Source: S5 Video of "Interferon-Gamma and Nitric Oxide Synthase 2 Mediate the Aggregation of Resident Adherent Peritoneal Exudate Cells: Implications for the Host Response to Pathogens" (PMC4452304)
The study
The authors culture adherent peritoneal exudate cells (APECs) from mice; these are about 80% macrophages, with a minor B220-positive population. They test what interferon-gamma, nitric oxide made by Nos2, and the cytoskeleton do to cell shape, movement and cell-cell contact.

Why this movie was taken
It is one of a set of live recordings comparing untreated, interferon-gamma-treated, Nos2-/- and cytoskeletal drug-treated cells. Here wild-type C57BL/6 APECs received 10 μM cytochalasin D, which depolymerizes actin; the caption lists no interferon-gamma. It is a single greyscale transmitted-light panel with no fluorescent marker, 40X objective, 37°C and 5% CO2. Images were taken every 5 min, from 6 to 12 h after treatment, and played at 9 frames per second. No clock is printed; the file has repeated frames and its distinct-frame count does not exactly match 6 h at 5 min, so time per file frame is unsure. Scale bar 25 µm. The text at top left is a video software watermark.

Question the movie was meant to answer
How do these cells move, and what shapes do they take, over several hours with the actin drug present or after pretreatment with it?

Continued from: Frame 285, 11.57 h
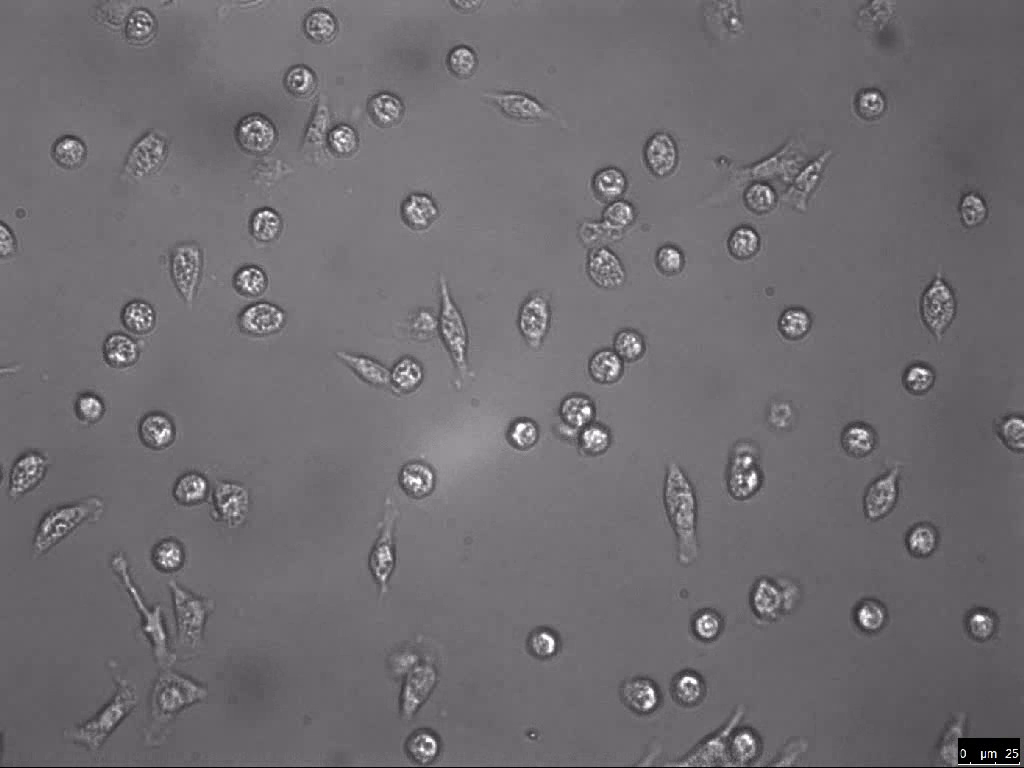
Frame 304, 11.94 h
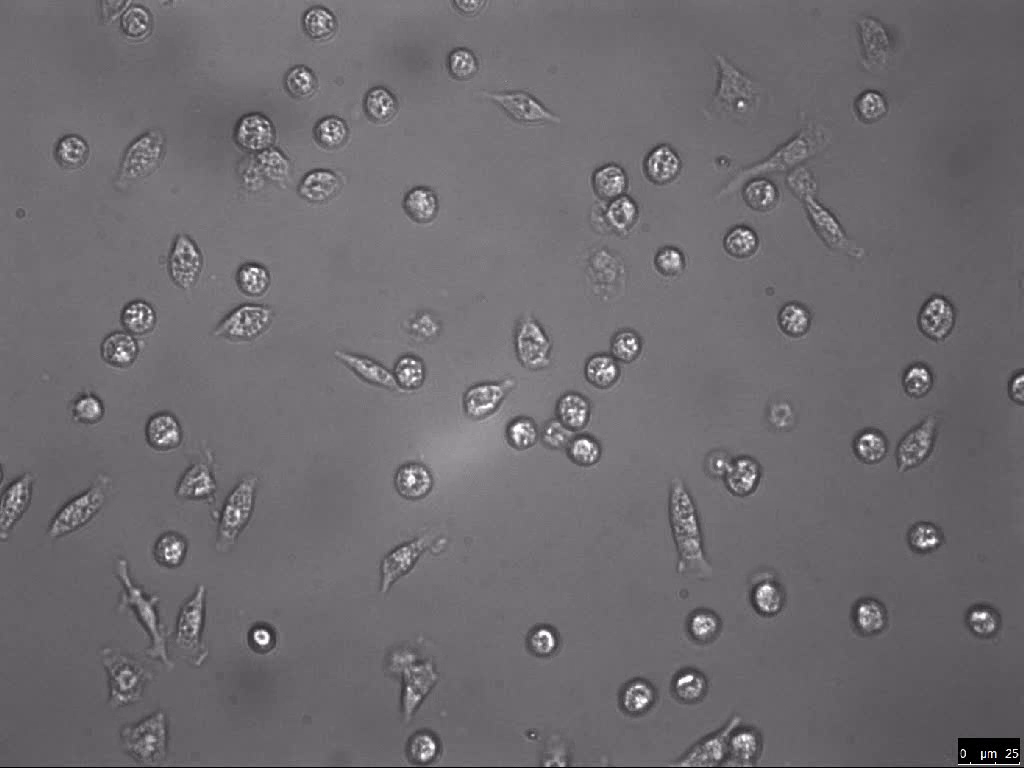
Near 12 h the cells still round, respread and crawl, but fewer of them do so: about a tenth now shift by more than 5 µm per acquisition, against about a fifth early on. The long central spindle, probably a macrophage, leaves its faint partner, contracts to an oval and moves about 30 µm before growing a short process. A sphere at upper left elongates almost in place, then crawls nearly 30 µm and compacts, so spreading precedes translocation. Another spindle shortens and re-extends on a new axis, while an oval cell above the centre flattens within about one acquisition without moving, as rapid adhesion and residual or recovered actin assembly would allow.

At right, the pale small partner keeps shifting around its rounded host and ends beside it on a narrow neck, still attached but not taken up. A small bright cell enters from below and moves on without spreading. At upper right, the sheet's neighbour stretches away while keeping its near end against it. The lower-central-right spindle remodels its flared end without travelling, and most spheres stay put, so motility remains uneven.

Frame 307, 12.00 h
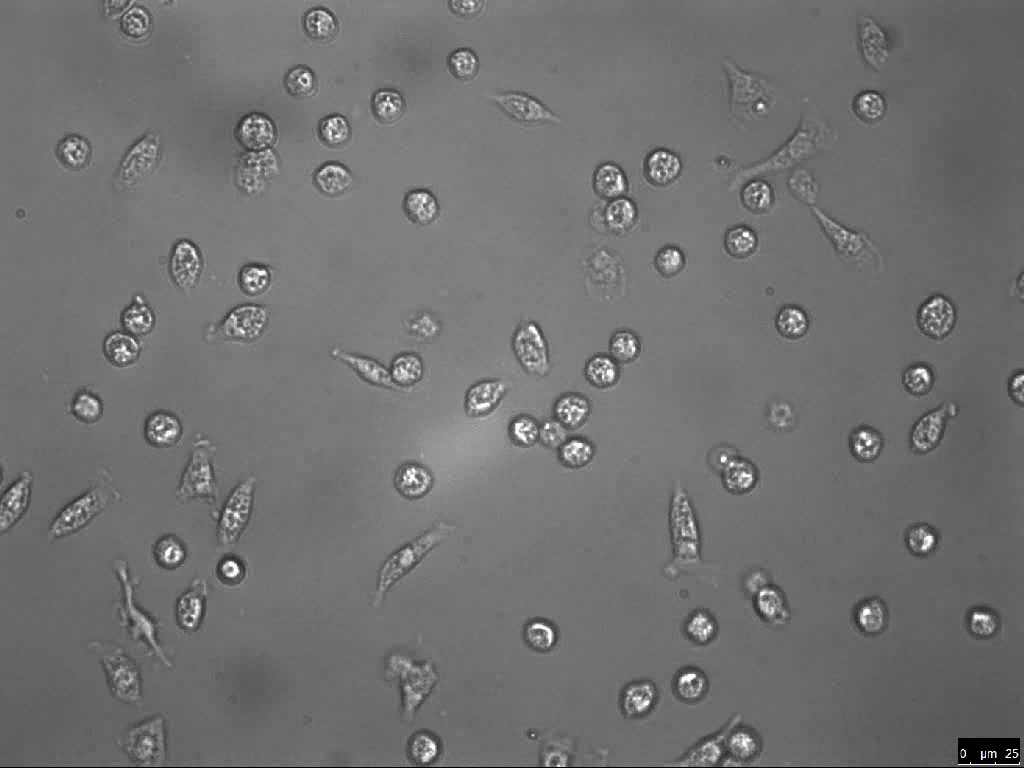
Over this last acquisition, the cells extend and contract independently of one another. The lower-central-right spindle holds its body still while its flared foot spreads sideways into a very thin veil. In the upper-right sheet's neighbour, the far end fans out as its middle thins to a thread, leaving an oval lobe behind that could be cytoplasm or a second cell. Such veils probably need residual or recovered branched-actin assembly. Meanwhile a lower-left spindle and one near the right edge contract to ovals, the latter keeping a small knob that may be a bleb or a withdrawing tip.

A lower-right sphere lengthens and re-exposes the faint partner that had been hidden against it, so that contact was never lost. The small bright cell jumps roughly 30 µm without spreading, again resembling lymphocyte motility.

Across the six hours, crawling, spreading and reversal continue beside many nearly stationary spheres, but the moving share falls by about half. Actin function therefore seems unevenly impaired rather than lost, though without an untreated comparison this movie cannot say how much is due to the drug.

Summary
These adherent peritoneal cells, mostly macrophages by culture composition, move by gripping the substrate, extending a process and contracting behind it. At 6.00 h they are already a mixture of refractile spheres, flat granular cells and spindles, and all three forms remain at 12.00 h. The forms interconvert: spindles round up (6.18 h), spheres flatten (6.59, 9.00 h) and crawlers rebuild a front at the opposite end (8.63, 11.39 h). Some cells move 45-70 µm between notes with a veil-like margin leading and a tail behind (6.82, 8.24 h), while many spheres barely move. Contacts mostly form and break, as when a four-cell cluster assembled by 8.63 h comes apart by 9.00 h. The lower-left spindle stays anchored throughout, although its ends and sides remodel. Another cell on the left repeatedly stretches away from one spot and is pulled back to it from about 7 to 10.9 h, then rests there as a sphere. Such protrusion and contraction probably need residual or recovered actomyosin. Motility is very uneven between cells and declines: the share shifting more than 5 µm per acquisition falls from about a fifth in the first half to about a tenth at the end.

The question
The movie answers this partly. It clearly shows what the cells do from 6 to 12 h: they round, respread, elongate, form tails and thin veils, and crawl in bouts with frequent reversals (6.00, 6.88, 8.63, 10.86 and 12.00 h). Rounding is neither universal nor permanent. The movie does not show how much cytochalasin D changed shape or speed, because it has no untreated cells, no pre-drug frames and no actin label. The study's untreated movie, taken at 18-24 h in a denser field, also contains spheres, spindles and flat cells that change shape and move, with about a quarter, later a fifth, of cells shifting more than 5 µm per acquisition. The mixture of shapes alone is therefore no sign of the drug, and age and density differ too much to blame the drug for the lower late motility. The background leaves continued exposure and pretreatment both possible. Fibroblasts rebuild actin structures within 30 min of washing out the related cytochalasin B (PMC4847871), so after pretreatment alone little impairment might remain. Repeated frames make exact speeds unreliable.

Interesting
1. The left-hand stalked cell makes about eleven excursions, mostly alternating in direction, and each time returns to the same spot (7.16, 7.75, 8.63, 9.88, 10.41, 10.86, 11.39 h), sometimes recoiling onto its tail tip within one or two acquisitions. One long-lived adhesion may outlast every front while cortical tension shortens the stalk. The returns are certain, the mechanism is not. Microtubules might hold the stalk, but spindles also form in the study's colcemid movie, so they may not be needed for long shapes. Labelled actin, tubulin and paxillin, with blebbistatin or integrin blocking, would test it; vehicle-treated cells would show whether the drug favours such tethering.

2. A flat cell keeps one small sphere from about 6.9 h to 12.00 h, through crawling and repeated rounding, while most contacts are brief. From about 11.1 h the sphere is a pale disc with a bright grain that moves around its rounded host without being visibly engulfed. This could be selective adhesion, perhaps macrophage to lymphocyte, or stalled uptake of a dying cell, as impaired actin might cause. I am fairly confident that the pair persists, but the sphere's identity is unknown. Live F4/80, B220 and a death dye, with integrin blocking, would test it.

3. Small bright cells travel far without spreading (about 65 µm by 7.16 h; two at 10.41 h, one with a trailing tail; another at 12.00 h) while neighbouring spheres stay put. Low-adhesion lymphocyte motility is plausible and drift less so; confidence is moderate. B220 and CD3 labelling, faster imaging and a cytochalasin dose series would help.

